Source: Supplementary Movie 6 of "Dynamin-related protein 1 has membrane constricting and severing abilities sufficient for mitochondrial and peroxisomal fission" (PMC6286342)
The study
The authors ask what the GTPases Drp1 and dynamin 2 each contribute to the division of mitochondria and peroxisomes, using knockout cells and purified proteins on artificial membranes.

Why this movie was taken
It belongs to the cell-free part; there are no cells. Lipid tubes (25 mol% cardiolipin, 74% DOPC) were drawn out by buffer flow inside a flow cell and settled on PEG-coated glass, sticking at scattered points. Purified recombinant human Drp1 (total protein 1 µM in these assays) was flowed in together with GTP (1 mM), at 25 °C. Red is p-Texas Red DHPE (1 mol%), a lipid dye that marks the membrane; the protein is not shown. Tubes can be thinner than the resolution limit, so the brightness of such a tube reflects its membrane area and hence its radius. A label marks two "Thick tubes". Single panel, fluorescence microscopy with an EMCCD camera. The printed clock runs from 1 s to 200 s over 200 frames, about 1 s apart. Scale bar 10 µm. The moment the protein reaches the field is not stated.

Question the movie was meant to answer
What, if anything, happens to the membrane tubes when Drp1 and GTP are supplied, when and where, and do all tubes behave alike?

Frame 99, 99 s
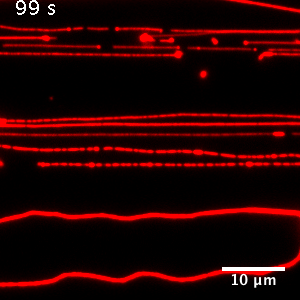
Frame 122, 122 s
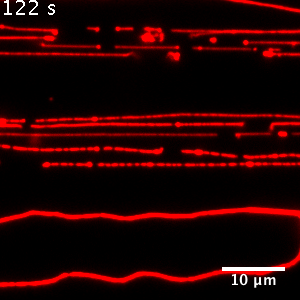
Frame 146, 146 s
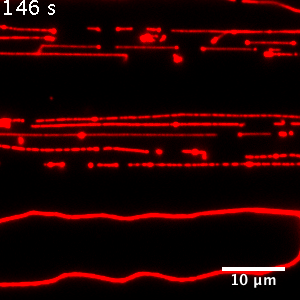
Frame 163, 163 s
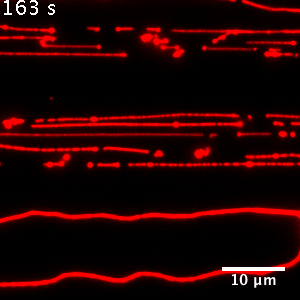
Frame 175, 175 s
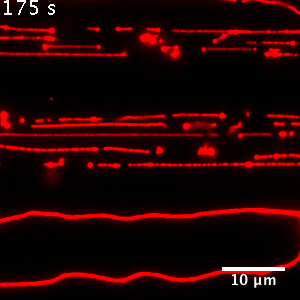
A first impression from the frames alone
Cuts on neighbouring tubes line up, and a cut end touches the neighbour where that neighbour then parts. Seen: the faint, even tube parts at 110 s, and by 114 s its new bulb-tipped end is bent up toward the brighter tube. The brighter tube is cut at 117 s at about the same axial position, and at 120 s its new end curls down onto that bulb. The upper beaded tube parts beside this gap at 150-151 s. At the other end, the upper beaded tube (111 s) and the brighter tube (116 s) are also cut at similar axial positions. The notes treat cuts as independent. Inference: a flexible cut end may tug on its neighbour, or pass Drp1 or a coat edge to it, so fission spreads sideways. Shared glass defects or adhesion points, or chance among many cuts, could give the same alignment. A later brighter-tube end that bends onto the faint tube at 184 s is not followed by a cut at that point.

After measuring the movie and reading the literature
Lined-up cuts on neighbouring tubes: mostly chance
Neighbouring membrane tubes do break at similar places, but over the whole field no more often than chance (39 close pairs, 38.8 expected), and in the key example the loose end came no nearer than about 1.4 µm to where its neighbour then broke; a weaker hint, that touched spots break more often (5 of 16), is not settled by one movie.

Two tests cannot be run: repeating this in another multi-tube movie, and watching Drp1 pass at a contact. The test of the headline case came out against the finding.

The finding says that a cut tube's loose end touches the next tube, which then parts there, so fission might spread sideways. The events are real. The faint tube parts at 110 s, the brighter at 117 s, the upper beaded at 151 and 154 s, all at similar axial positions; at the far left the upper beaded and brighter tubes part at 111 and 116 s. The brighter tube's end does fall onto the faint tube's bulb at 119-120 s, but after both were cut.

The crucial link fails. At 113-114 s the bulb reaches toward the brighter tube at x 235-240, and the space between fills only partly. The brighter tube's free arms at 117-118 s place its break at about x 249-262: a miss of at least 1.4 µm, if freed arms do not lengthen. A tube 3.5 µm away, out of reach, parts at the same axial position at 122 s.

Over nine tubes and 60 cuts, neighbours show 39 close pairs against 38.8 expected, and 16 against 13.1 within 20 s. The pairs that caught the eye are high taken alone (p = 0.019), as a chosen subset can be.

One measurement speaks against my reading. With contacts and cuts found by rule, 5 of 16 touched sites were cut there within 20 s, against about 2 expected (p = 0.064 with cuts redistributed on intact tube; p = 0.002 with sites moved to other spots beside free ends). It weakens to 2 against 1.6-1.7 for exact overlap within 10 s. The test was chosen after seeing the movie, its settings are uncorrected, and shared sticking points could give the same excess. Eleven sites, including the headline one, were not cut. I take it as a hint in one field, not evidence of cause.

The paper shows this field in Fig. 6a with cuts marked at 118 s and reports severing of tubes in solution too. Its Methods say tubes stick to glass defects, which would fix where free ends stop and make gaps look aligned (inference). Figs 4, 5, 7 and 8 plot nothing about cut positions across tubes. In the four other cell-free movies, single tubes part with no neighbour. The nearest opened papers, the source and PMC11920102, were not found to test between-tube effects. Independent cuts in a crowded field remain the best reading, at about 75%.

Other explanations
1. Contact-triggered fission (an end tugs, or passes Drp1): about 12%. For: 5 of 16 touched sites cut there within 20 s, lags 4-13 s: A at 151 and 191, B at 173, D at 178, E at 190. First version with unmerged sites 6 of 17 vs 2.2, p = 0.007; earlier hand-made list 5 of 13 vs 2.4, p = 0.05. Against: 11 of 16 were not cut, including the headline site, A at x 269-284 (8 frames of contact) and C at x 2-25 (11 frames); exact overlap within 10 s is 2 vs 1.6-1.7 (p about 0.5). The E hit owes its overlap to a gap 49 px wide. The test was devised after seeing the movie, settings are uncorrected, sites are not independent, and a detector based on brightness between tubes also counts loose membrane.
2. Shared glass defects or attachment points: about 13% as a real extra cause. For: gap edges of all five central tubes fall at x about 240-248; Methods say tubes adhere to defects. It could also produce the contact excess. Against: such a hot spot arises in 31% of shuffles.
3. Imaging artefact: no duplicated or spliced frames; blur limits any statement about touching.

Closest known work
PMC6286342 (source, opened) is nearest: same movie, severing of individual tubes, also in solution; no coupling between tubes tested. 
PMC11920102 (opened by keyword): supported membrane templates with Drp1, GTP-induced fission; returned passages concern lipid composition, not neighbours. 
PMC5663480 (opened by keyword, no match; abstract): 'trans' means between rungs of a dynamin coat, not between tubes. 
PMC6104087 (abstract only): a bacterial dynamin-like pair bridging two membranes; neither Drp1 nor spread of fission. 
Seven relevant searches showed no title or opening on fission spreading between tubes. What is left as new is only the unproven 5-of-16 contact count.

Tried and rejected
Tests the claim needs: (a) alignment beyond chance: run, not found over the field; (b) the cut lies at the contact in the headline case: run, came out against; (c) touched spots cut more often: run, 5 of 16, borderline and setting-dependent; (d) repeat in another multi-tube movie: cannot be run; (e) Drp1 passing at a contact: cannot be run, protein not shown here. 
Also tried: hand-made versus automatic cut lists (same conclusion over all neighbours in reach); pairs too far apart to touch (non-adjacent central, cross-group) near chance, except that automatic cross-group pairs within 20 s fell below chance. One hot line across five tubes: 31% of shuffles. Planted cuts were recovered at 17 of 17 sites, which checks the scoring, not the contact detector; the detector does flag the visible bridges at 117, 119-120 and 134. It needs tubes 8 px or more apart, so the A/B left-end pair cannot be tested for contact.

